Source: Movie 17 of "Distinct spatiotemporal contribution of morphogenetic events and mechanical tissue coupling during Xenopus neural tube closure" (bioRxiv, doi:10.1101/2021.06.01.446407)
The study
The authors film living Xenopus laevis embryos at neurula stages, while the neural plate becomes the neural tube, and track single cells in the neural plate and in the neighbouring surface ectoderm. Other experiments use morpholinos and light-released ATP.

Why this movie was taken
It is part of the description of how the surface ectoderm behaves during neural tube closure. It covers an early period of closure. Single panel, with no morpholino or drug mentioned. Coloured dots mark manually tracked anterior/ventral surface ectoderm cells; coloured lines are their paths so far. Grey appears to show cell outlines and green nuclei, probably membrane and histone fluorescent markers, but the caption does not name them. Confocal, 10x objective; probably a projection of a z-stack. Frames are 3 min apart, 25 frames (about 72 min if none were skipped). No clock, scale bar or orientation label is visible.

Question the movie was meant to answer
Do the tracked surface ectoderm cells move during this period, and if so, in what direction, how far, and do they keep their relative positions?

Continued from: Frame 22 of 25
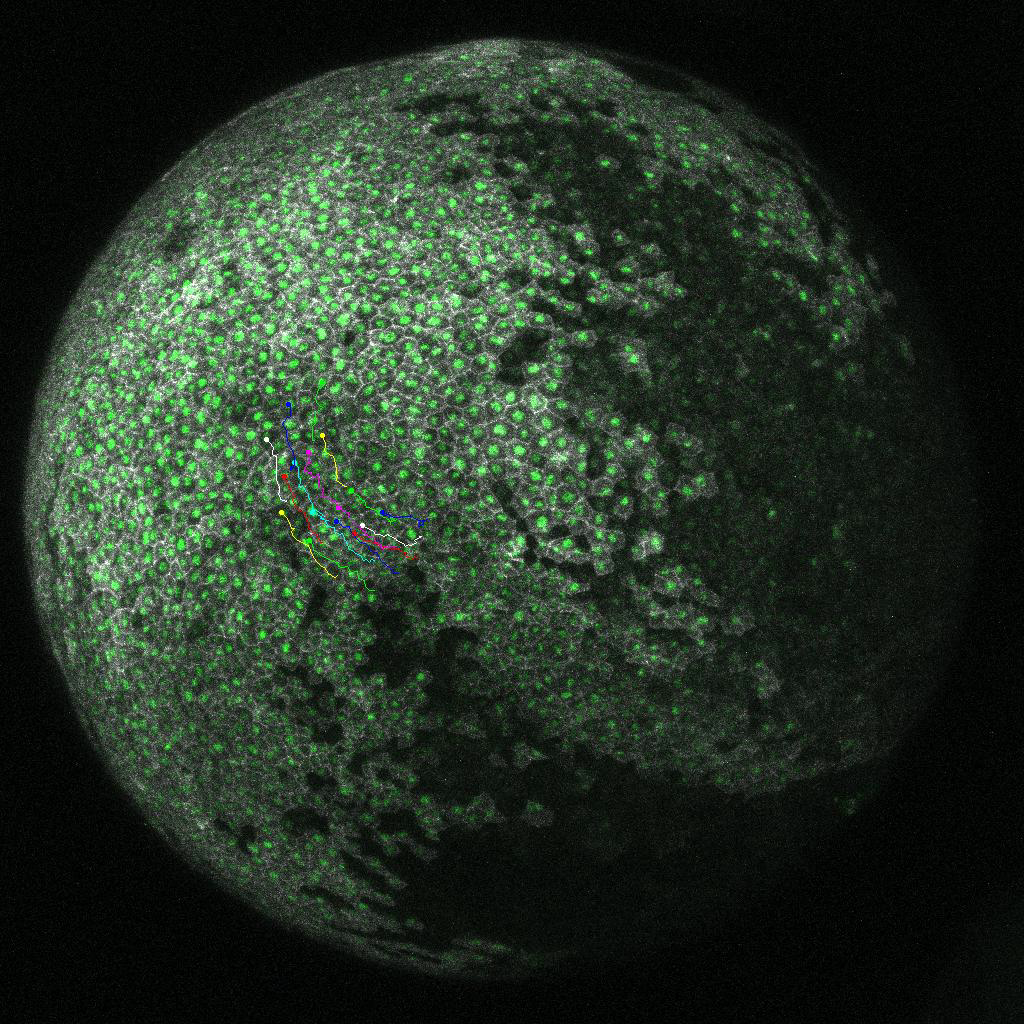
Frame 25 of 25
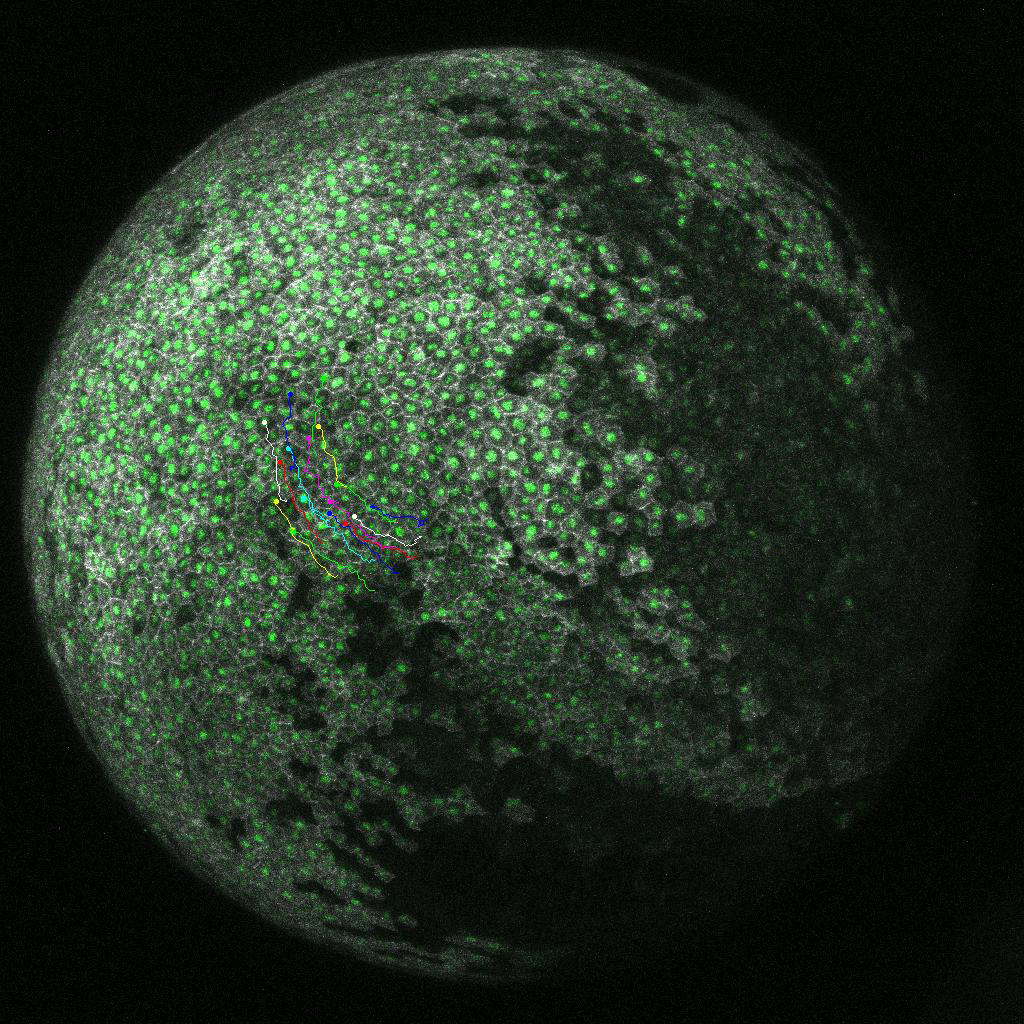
The anterior/ventral ectoderm ends the movie still being carried in a shared turn, as a connected sheet. Over these last 9 min most tracked cells advance about half to nearly one cell diameter. Only the foremost deep cell slows clearly, to about a quarter of a cell diameter; the other deep cells keep coming. Small changes in spacing between marked cells are again not matched by the tissue around them, so they do not establish compression. Border clusters still circulate the opposite way with their gaps intact.

To answer the question: over about 72 min these cells do move, covering roughly three and a half to five and a half cell diameters along similar arcs. They keep their order, with no resolvable neighbour exchange, as junction-linked cells should. The whole embryo surface turned by about 27° in that time, which explains most of the motion in view. It does not explain all of it: with that turn subtracted, the tracked patch still shifts by roughly one and a half to two cell diameters toward the densely labelled side and the upper clone border, together with the ectoderm around it. Whether that remainder points toward the folds needs a dorsal landmark.

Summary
The surface ectoderm behaves here as a junction-linked sheet whose cells travel together. In Xenopus generally, this tissue follows the neural folds and finally covers the tube; migrating deep cells have been proposed to pull it (PMC5106510), while later work describes its medial movement as passive and driven by the neural plate (PMC9868421). At 0 min the tracked anterior/ventral cells form a loose group in continuous epithelium. By 18 min (frame 7) they have shifted up to about a cell diameter in diverging directions. By 36 min (frame 13) their paths curve: cells deeper in the labelled epithelium head toward the upper clone border, while those near the turning centre slide toward the densely labelled side. Through 54 and 72 min (frames 19 and 25) these become nested arcs, and the group itself has turned by roughly 30°. The whole visible surface turns in the same sense from the first interval, about 3° every 9 min and 27° in all, which accounts for about 83% of the motion. Most of the motion is therefore probably whole-embryo turning, with a slower deformation added. No fold is identifiable, so its pull cannot be judged.

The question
The movie answers this partly. The tracked cells do move: paths are short in frame 7, clearly directed in frame 13 and about three and a half to five and a half cell diameters long by frame 25. Direction depends on position, sideways near the turning centre and toward the upper clone border farther out. Order is kept, with no neighbour exchange resolvable at this magnification; small changes in spacing between marked cells are mostly not shared by the tissue around them (compare frames 1 and 25). After the whole-embryo turn is subtracted, the patch still moves roughly one and a half to two cell diameters, so some of its movement is probably real. What remains open is whether that part is dorsal, because no dorsal landmark is clear.

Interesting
1. The ectoderm turns unevenly. Between frames 1 and 25, clone-border tissue turns by about 45°, the tracked patch by about 30° and the lower ectoderm by about 10°. With the average turn removed, the tracked cells belong to a broad stream of ectoderm across the middle of the view. This could mean tissue flow and shear, or tilt of a curved surface. Confidence is high for the pattern, low for its cause. Tracking all nuclei in 3D and subtracting rigid rotation would separate them.

2. The lower ectoderm shrinks in projection by about a fifth while the border tissue expands by about a fifth; nuclei crowd in the first and spread slightly in the second, and the tracked patch shrinks by about a tenth. Foreshortening on a sphere would change these areas by only a few percent, so real compression and stretch are likely, but the embryo is not a perfect sphere. Confidence is moderate. Segmenting membranes and measuring cell areas on the curved surface would test it.

3. Ragged clone edges and small unlabelled gaps persist for 72 min. The interdigitation probably arose earlier, with little mixing now. Confidence is moderate, since small exchanges would be missed. Higher-magnification imaging of two-colour clones from gastrulation onward, scoring junction changes and divisions, would show when mixing occurs.

